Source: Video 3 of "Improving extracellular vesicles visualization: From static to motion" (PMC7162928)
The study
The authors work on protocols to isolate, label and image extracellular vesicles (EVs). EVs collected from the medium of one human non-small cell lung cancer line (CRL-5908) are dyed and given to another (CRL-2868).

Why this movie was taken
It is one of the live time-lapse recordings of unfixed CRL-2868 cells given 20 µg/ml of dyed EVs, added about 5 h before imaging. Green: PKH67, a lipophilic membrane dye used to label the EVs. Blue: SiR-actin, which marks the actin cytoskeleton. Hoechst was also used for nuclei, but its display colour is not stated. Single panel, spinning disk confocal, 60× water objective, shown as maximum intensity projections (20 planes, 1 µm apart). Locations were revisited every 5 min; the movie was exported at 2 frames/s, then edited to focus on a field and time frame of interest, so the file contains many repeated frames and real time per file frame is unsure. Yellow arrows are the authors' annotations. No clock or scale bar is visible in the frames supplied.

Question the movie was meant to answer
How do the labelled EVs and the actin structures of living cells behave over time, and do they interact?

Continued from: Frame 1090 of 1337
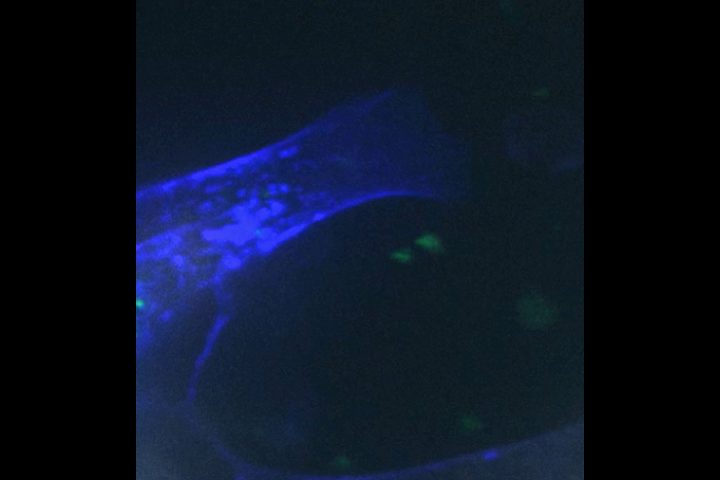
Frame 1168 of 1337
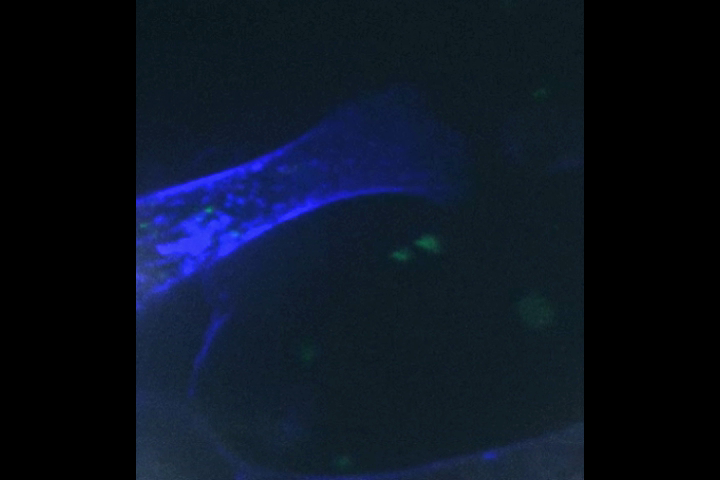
The neighbouring cell keeps drawing its body rearward through a narrowing trunk while its front stays spread, probably because front adhesions hold against actomyosin contraction. The large actin-positive blob and nearby puncta shift back again, and the lower margin pulls up. The sheet's actin dims and the fine line to its upper corner is lost, so tension or actin there may be falling, though defocus could contribute.

Two PKH67 spots beside the blob do not simply follow it. At the last step one lies slightly farther forward, while the other lies farther back against the lower cable, as the blob edges rearward. If these are the same spots, their opposite movements favour motor-driven endosomes over bulk carriage, but do not prove uptake.

The neck fades as the stalk's upper end stays put, so the stalk is probably anchored independently. That weakens my idea of membrane being drawn out. Outside, the bright pair stays fixed, while one patch near the recipient's cortex disappears and another appears in the gap, consistent with drift.

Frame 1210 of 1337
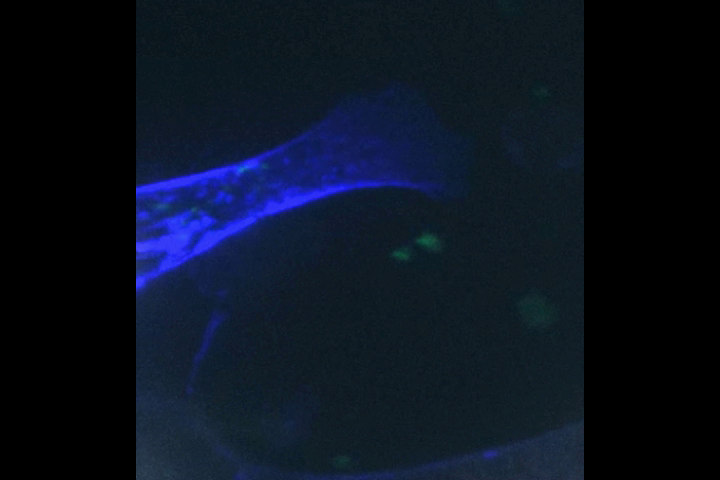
The neighbouring cell continues to draw its body rearward and narrow its trunk, probably by actomyosin contraction against a front that still holds. The actin-positive blob and puncta step back, the lower margin lifts, and its cable looks thicker farther forward, as bundling under tension would produce.

One PKH67 spot stays beside the retreating blob, which suits cargo carried with the body. At the second step the spot by the lower cable is gone and a streak lies along the upper bundle, with a fainter piece ahead. It could be that spot crossing forward, a faint forward spot moving back, or a new arrival. Its alignment suggests a tubular endosome or movement along cytoskeletal tracks, but projection cannot prove actin contact or uptake.

As the trunk lifts, a faint rounded outline appears above the stalk, so the neck I described was probably the rim of the old tethered body. The stalk's actin dims. Outside, the gap patch vanishes, consistent with drift, while the bright pair stays fixed.

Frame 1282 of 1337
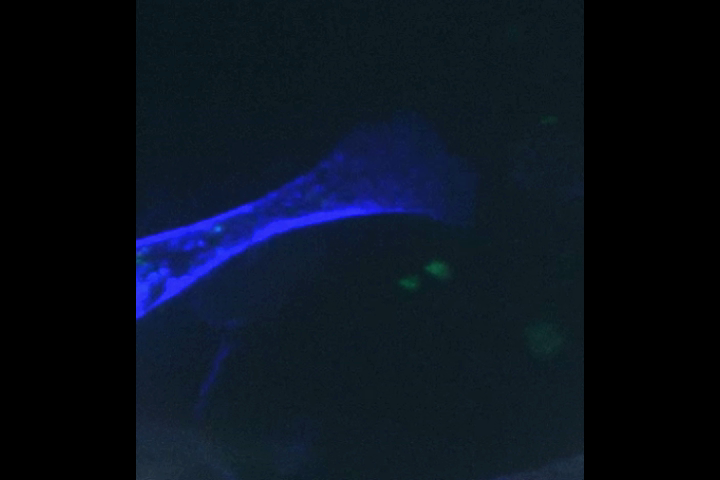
The neighbouring cell keeps drawing its contents rearward and is squeezing its trunk thinner, with the mid-trunk losing about a third of its width, probably as actomyosin contraction empties a protrusion whose front still adheres. Allowing for a late field jump shared by the outside pair and the stalk, the upper margin moves inward and the blob slips back, while the sheet's outline barely changes. The upper bundle's smooth forward stretch gives way to a row of actin puncta, probably through disassembly or lost tension, whereas the lower cable stays thick, perhaps now bearing more of the load.

The PKH67 streak on the upper bundle is gone. A compact spot lies slightly farther forward and off the bundle, then steps back, first a little and then much farther, into mid-trunk, and barely moves as the margin closes toward it. If this is the same material, leaving the bundle and travelling rearward before a pause fits an endosome, but projection cannot prove uptake. The spots around the blob leave view with it.

The tethered body's outline briefly sharpens as the stalk dims. The recipient's cortex leaves view mainly through the field jump.

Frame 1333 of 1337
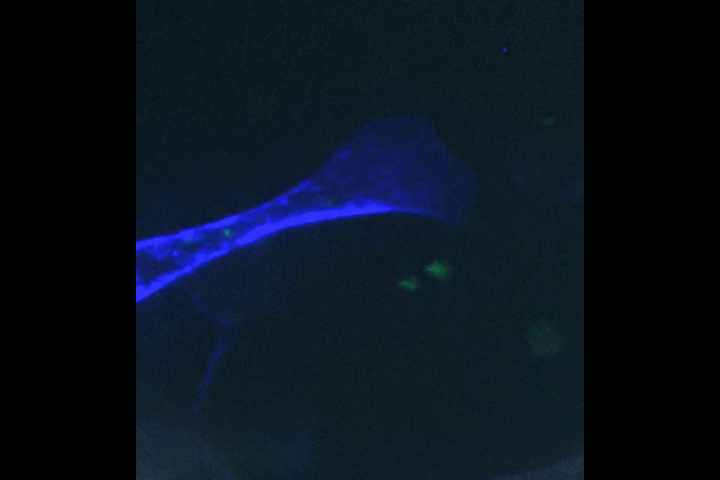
The neighbouring cell continues to empty and thin its trunk: toward the rear mainly the lower margin lifts, while nearer the sheet the upper margin sinks inward. The large blob has left view and the remaining actin puncta slip rearward, while the sheet stays spread. This still fits actomyosin contraction against front adhesions. Late in the interval the sheet's leading outline becomes smoother, probably a small lamellipodial adjustment.

The PKH67 spot in mid-trunk first lies slightly farther forward, then steps back a little toward the lower cable. If it is the same cluster, its forward step against the retreating puncta suggests an endosome on motors more than passive carriage, and its pause was short. It also separates from an actin-positive punctum it had overlapped, so that overlap was not lasting binding. Uptake remains unproven.

Outside, extra labelled material beside one member of the bright pair comes and goes, consistent with drift. The tethered body's rim reappears as the trunk lifts, supporting its identity as an older structure.

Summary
The system pairs extracellular PKH67-labelled EV material with lung cancer cells whose actin builds tethers, bundles and a migrating protrusion. Each image persists for about 21 file frames, giving 63 distinct images; if each is one 5 min visit, the movie spans roughly 5 h.

Early on (frames 1–337), the first cell holds a tense cortex and thin tethers. One tether retracts by frame 130, while labelled patches mostly stay put or come and go. From frame 217 a neighbouring cell enters. It spreads a sheet by about frame 409, probably by actin assembly at its front, and gathers bundles into a thick cable by 595–661. Its nucleus, seen as a probable Hoechst glow, enters the protrusion's base from about 616, and the body behind it, crowded with PKH67 spots, moves in around 766–940. The nucleus turns back at about 961–982 and leaves view by 1216. From 1024 to the end the trunk thins to under half its width near the edge of view while the front stays spread, probably through actomyosin contraction against front adhesions. The bright outside PKH67 pair, complete by frame 103, stays nearly fixed except at 832–874, when its members close up as the sheet's corner reaches them and then separate again. The pair's signal falls by more than half without moving away, so dimming of labelled material here need not mean degradation.

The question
The movie answers it partly. It clearly shows two kinds of behaviour: outside patches that sit still or drift in and out, and spots in or on the neighbouring cell that move and rearrange with it (frames 832–1090). Actin is plainly dynamic. Interaction is only suggested. A cluster overlaps a bundle tip (337), the marked patch may step inward over the sheet (424–451), and two marked patches near the front may do so again (874–895). Compact spots over the sheet go both ways: outward (340–382, 532–574) by far more than the margin advances, inward (640–682), then outward again (703). If these are single clusters, neither retrograde flow nor passive carriage explains them, and motor-driven endosomes would. Later spots also move against the retreating puncta (1168, 1333). However, 5 min gaps hide identities, and projection cannot prove contact or uptake. The first cell's retracting tether captured nothing visible (130).

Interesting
1. The neighbour's front stays spread while its nucleus and body withdraw (1024–1333), so front adhesion may be uncoupled from rear contraction, perhaps during a failed turn. The behaviour is clear, the mechanism a guess. Image paxillin and myosin II, then inhibit ROCK or cut the cable with a laser.

2. Rounded bodies with actin rims stay tethered from frame 1, and one rim reappears by 1333. They are more than half as wide as the neighbour's nucleus, probably too large for migrasomes, which reach about 3 µm (PMC9817827), so large blebs or cell fragments are likelier. Their persistence is fairly sure, their identity not. Test with annexin V, TSPAN4 and electron microscopy, and track their origin from earlier times.

3. PKH67 spots crowd among SiR-actin puncta behind the probable nucleus (832–1024). These could be actin on endosomes, or SiR dye trapped in lysosomes. The overlap is clear in projection, its meaning uncertain. Compare with LifeAct and LAMP1 in single planes, add a dye-only control, and quench surface PKH67 to test uptake.

